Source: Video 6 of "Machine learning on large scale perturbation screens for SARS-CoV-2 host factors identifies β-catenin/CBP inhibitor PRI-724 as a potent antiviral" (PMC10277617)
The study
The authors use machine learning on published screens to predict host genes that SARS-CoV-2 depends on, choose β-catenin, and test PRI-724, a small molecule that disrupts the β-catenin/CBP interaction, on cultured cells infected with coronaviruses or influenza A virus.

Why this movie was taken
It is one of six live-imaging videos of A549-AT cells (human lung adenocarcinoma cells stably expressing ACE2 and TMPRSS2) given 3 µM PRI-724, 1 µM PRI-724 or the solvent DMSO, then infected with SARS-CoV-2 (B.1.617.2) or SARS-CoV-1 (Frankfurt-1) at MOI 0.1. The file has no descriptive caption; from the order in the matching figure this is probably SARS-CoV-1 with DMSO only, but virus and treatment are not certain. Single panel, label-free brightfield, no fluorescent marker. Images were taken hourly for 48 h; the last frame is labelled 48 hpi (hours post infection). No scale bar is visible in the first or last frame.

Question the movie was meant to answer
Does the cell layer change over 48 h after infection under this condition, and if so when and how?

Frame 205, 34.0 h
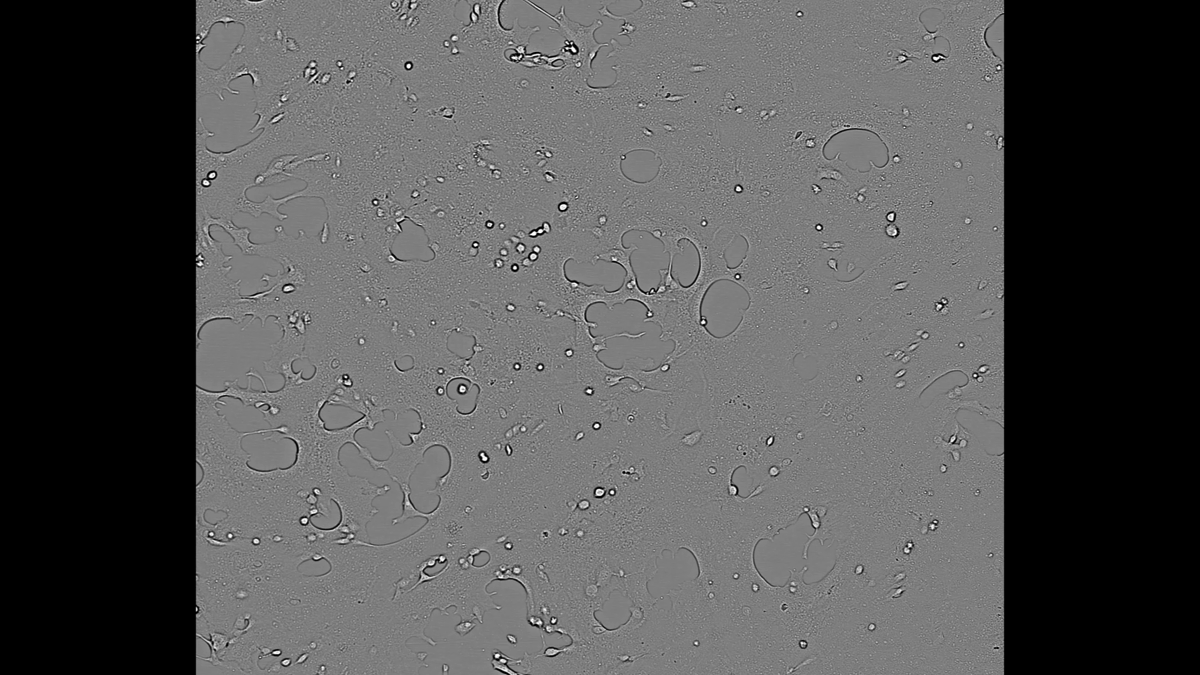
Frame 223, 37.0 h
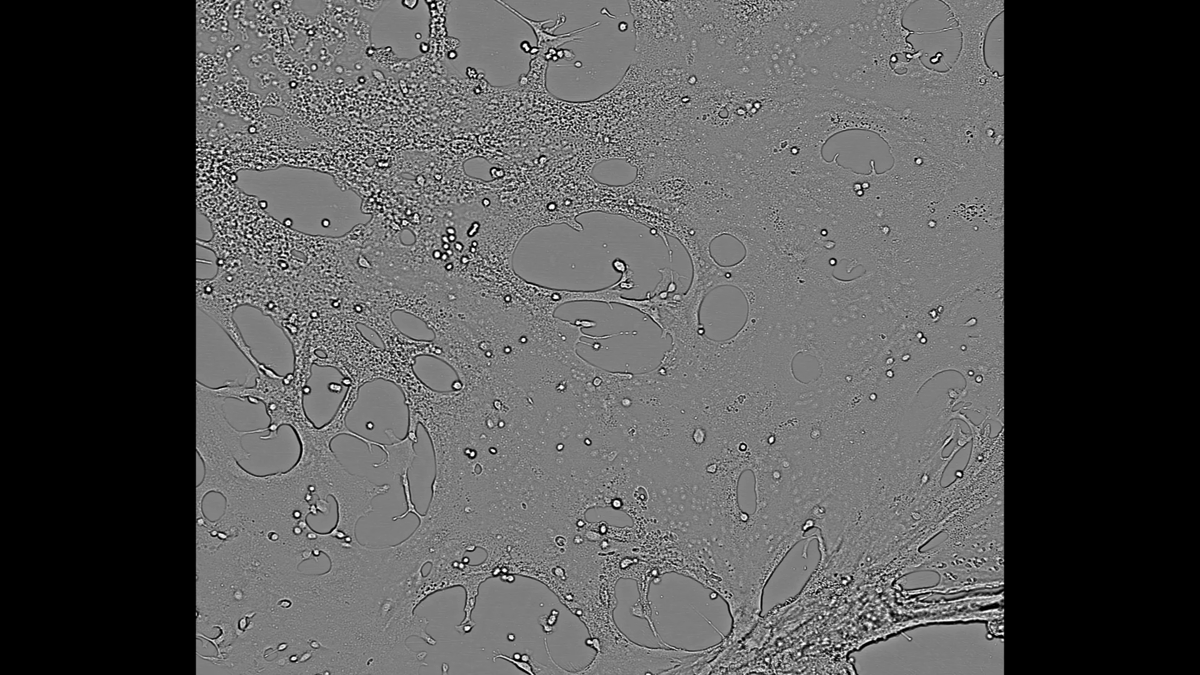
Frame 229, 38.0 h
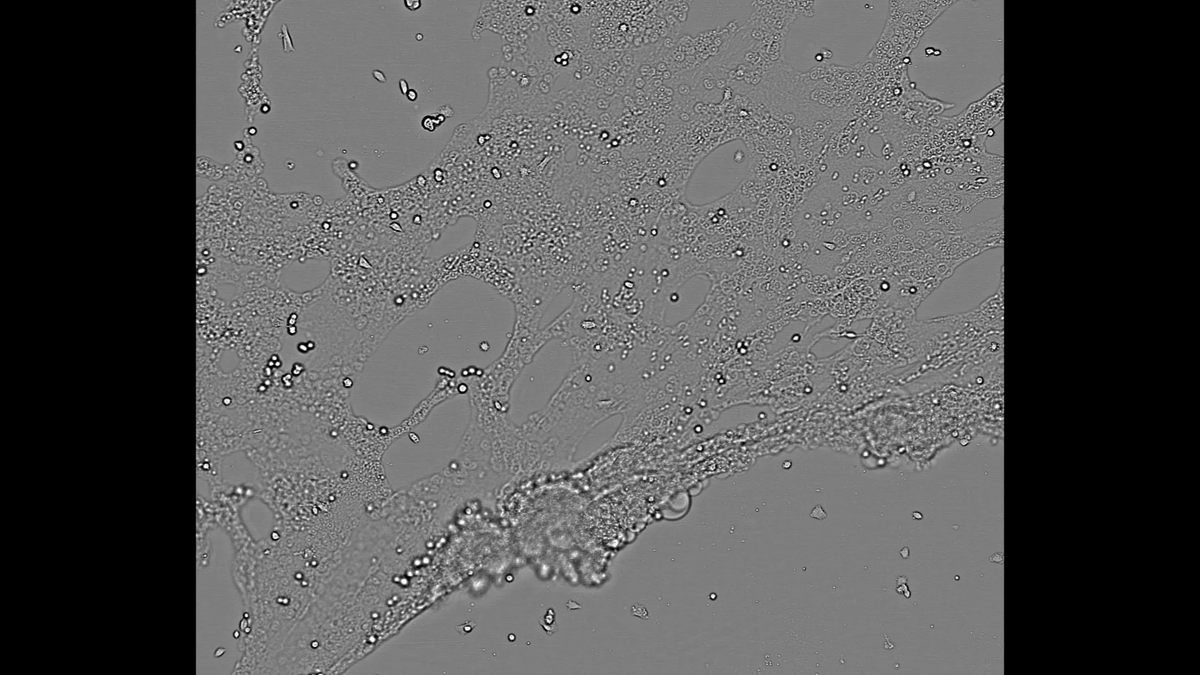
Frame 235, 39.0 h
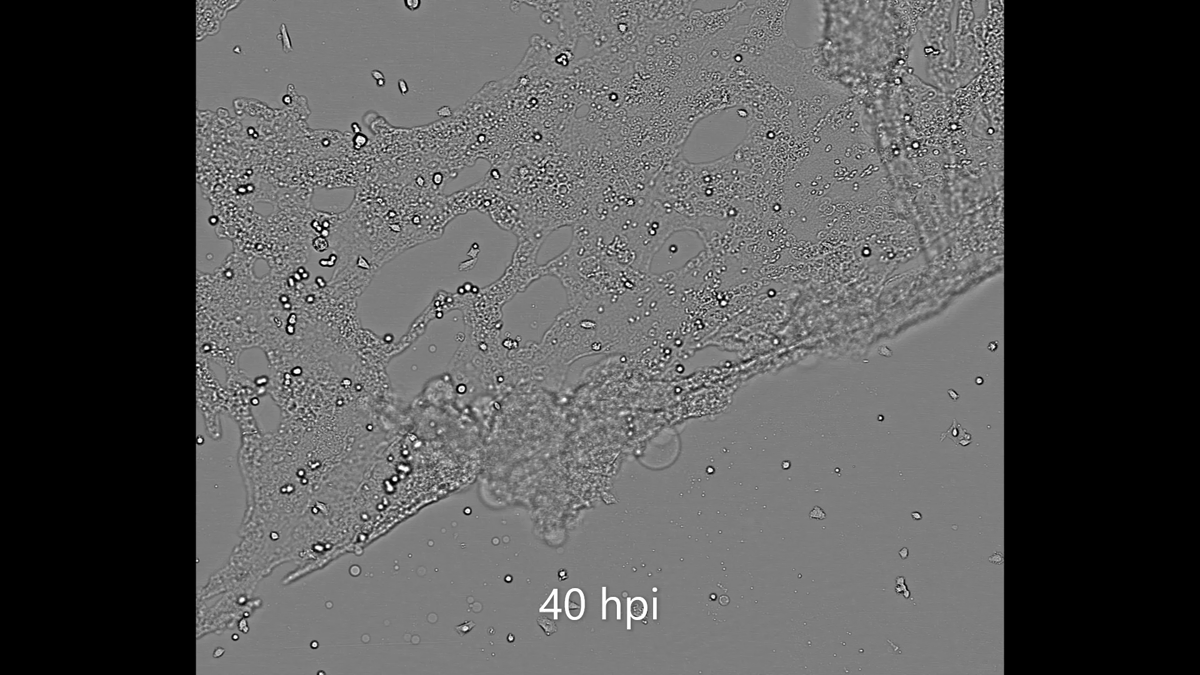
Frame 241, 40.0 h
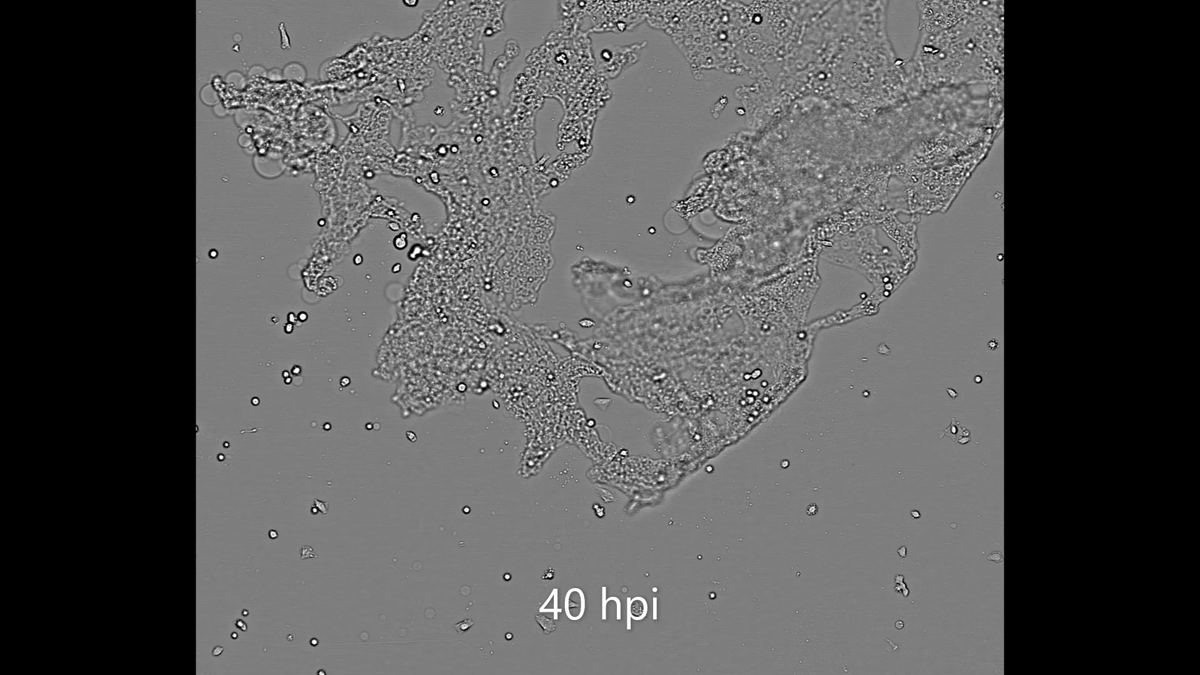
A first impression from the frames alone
A flat, fused layer stays attached for hours, then coarsens, contracts and detaches within a few hours. Seen: the layer is nearly borderless by about 31 h but stays thin and mostly attached, with slowly widening holes, to about 35 h. By 36-37 h coarse dark granules, a thickened band and taut cables appear at separated places, and by 41 h the original area is almost bare. Inference: fusion alone does not lift the layer. A later trigger shared through one cytoplasm (calcium rise, ATP loss with rigor-like contraction, or a death signal), or a mechanical cascade in which lost anchors load the rest, would explain widely separated regions changing together. Hourly sampling cannot show whether coarsening or loss of adhesion comes first. Both the trigger and its speed are unexplained by the background.

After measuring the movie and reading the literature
Fused infected cell sheet contracts, then peels off
Cells fused by a SARS coronavirus stay as a thin attached sheet for hours and then, over about four hours, pull into cables and peel away, while unfused cells beside smaller fused patches in two sister movies stay in place; what sets it off is not known.

First, what failed or could not be tested. Coarse granules are not a reliable forerunner: by eye they precede 5 of 9 onsets, cleanly by count only 2 of 9, and neither onset in Video 5. In one Video 3 patch they faded before contraction. No marker of death, calcium, ATP, adhesion or myosin exists, and one image an hour cannot show a fast wave. The cause is untested.

What is seen. In this SARS-CoV-1, solvent-only well (matched to Figure 2), cells fuse into a thin sheet that hardly changes from 31 to 35 h. At 36 h granular patches appear in the upper left while holes and stuck cells nearly superimpose on the hour before. At 37 h that quarter is contracted, and cables in the lower right line a torn edge. The upper right coarsens at 38 h. Bare plastic rises from 2% at 37 h to 68% at 41 h. So the observation holds, but the regions do not change together, and in the upper left coarsening comes before gross movement. A tear outside the field could be earlier still.

Does it repeat? Fused patches in Videos 3 and 5 do the same on a smaller scale, 8 onsets scored. Across the hour of contraction 8 of 8 boxes of unfused cells stayed within 3.2 pixels while 6 of 6 fused boxes became unrecognisable (boxes chosen by hand). This is strong evidence against a knocked plate in those wells; the main well has no unfused island to test. Videos 1 and 4 lose no area.

Why. In Video 3, 4 of 6 onsets began beside a patch already contracted. The best reading (inference, about 60%) is that contraction and loss of grip spread by pulling through connected fused cytoplasm. Single cells are known to do this: losing some adhesion triggers contraction that removes more. Early death of the cytoplasm as the regular first step (about 22%) has support from spike-made syncytia, which die with ATP loss and caspase activity, but the missing granules count against it. A shared chemical signal is about 15%.

Is it new? Figure 2 already plots the sudden drop near 37 h and shows the torn sheet at 40 h; the text calls it gradual lysis. Figure 1 does not show this sequence. The passages read do not describe contraction, peeling or order, and my seven searches found no match. Retraction of syncytia is ordinary cytopathology, so this is a new case of a known kind. What remains is the fused-only restriction and the order; imaging each minute with a myosin or death marker would decide the cause.

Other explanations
1. Local cytoplasmic injury or early death (granules as swollen organelles) always comes first and causes release. About 22%. For: in-place granules in the flat layer in main 36 h and Video 3 23 h; spike-made syncytia die with ATP fall and caspase-3/7 activity (PMC8384103). Against: not seen in 4 of 9 onsets, including both in Video 5; faded in E5; granule density in areas about to go bare overlaps widely, 12-227 per 10,000 px.
2. A chemical signal (calcium, ATP loss, death signal) through shared cytoplasm changing distant regions together. About 15%. For: the sheet is continuous. Against: UL leads by an hour; LR lies by a tear; Video 3 onsets are staggered 24-28 h. A wave faster than one hour cannot be excluded.
3. Medium or plate movement. About 3%. Against: 8 of 8 unfused boxes stay put in Videos 3 and 5. This test cannot be run in the main movie, which has no unfused island left, and an aggregate drifts over UL at 36 h.
4. Focus or display artefact. Under 1%: holes and stuck cells stay sharp while cytoplasm changes.

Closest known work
PMC10277617 (source, opened in passages): same event as curves and stills, called lysis; no morphology or order.
PMC8384103 (opened), nearest result on syncytium fate: spike/ACE2 syncytia grow steadily, then bubble and rupture with ATP fall and caspase/GSDME activation, blocked by ZVAD. Same: a delayed end after growth. Differs: no infection, small syncytia, rupture not sheet retraction.
PMC10165398 (opened in passages), nearest result on mechanism: de-adhesion and contraction feed each other. Differs: single HeLa cells, enzyme, no virus.
PMC11166935 (opened in passages): label-free SARS-CoV-2 imaging to syncytia and death, lipid-droplet and mitochondrial change; no collective retraction in those passages.
PMC13738719, PMC6931088, PMC6070779: abstracts only.
Left as new: the fused-only restriction and the hour-by-hour order, described at low time resolution.

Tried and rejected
Coarsening as a general precursor: tested on 9 onsets, clean in 2, visible in 5; the maximum-tile counts for E2-E4 one hour before are contaminated by a neighbouring rope. Granule density in future bare areas: overlapping, 12-227 per 10,000 px. Dense patch correlation: only about 10% or fewer windows match on the featureless layer, and in the grid version around Videos 3 and 5 only 7-8 near windows matched in the contraction hour, so larger hand-chosen boxes were used. Wave speed: too few time points. Granule totals before 31 h rejected because cell borders are counted (layers without syncytia give about 5000-6400). My earlier wording that Video 3 patches collapse independently was dropped: most adjoin a contracted one. No micrometre scale was used.

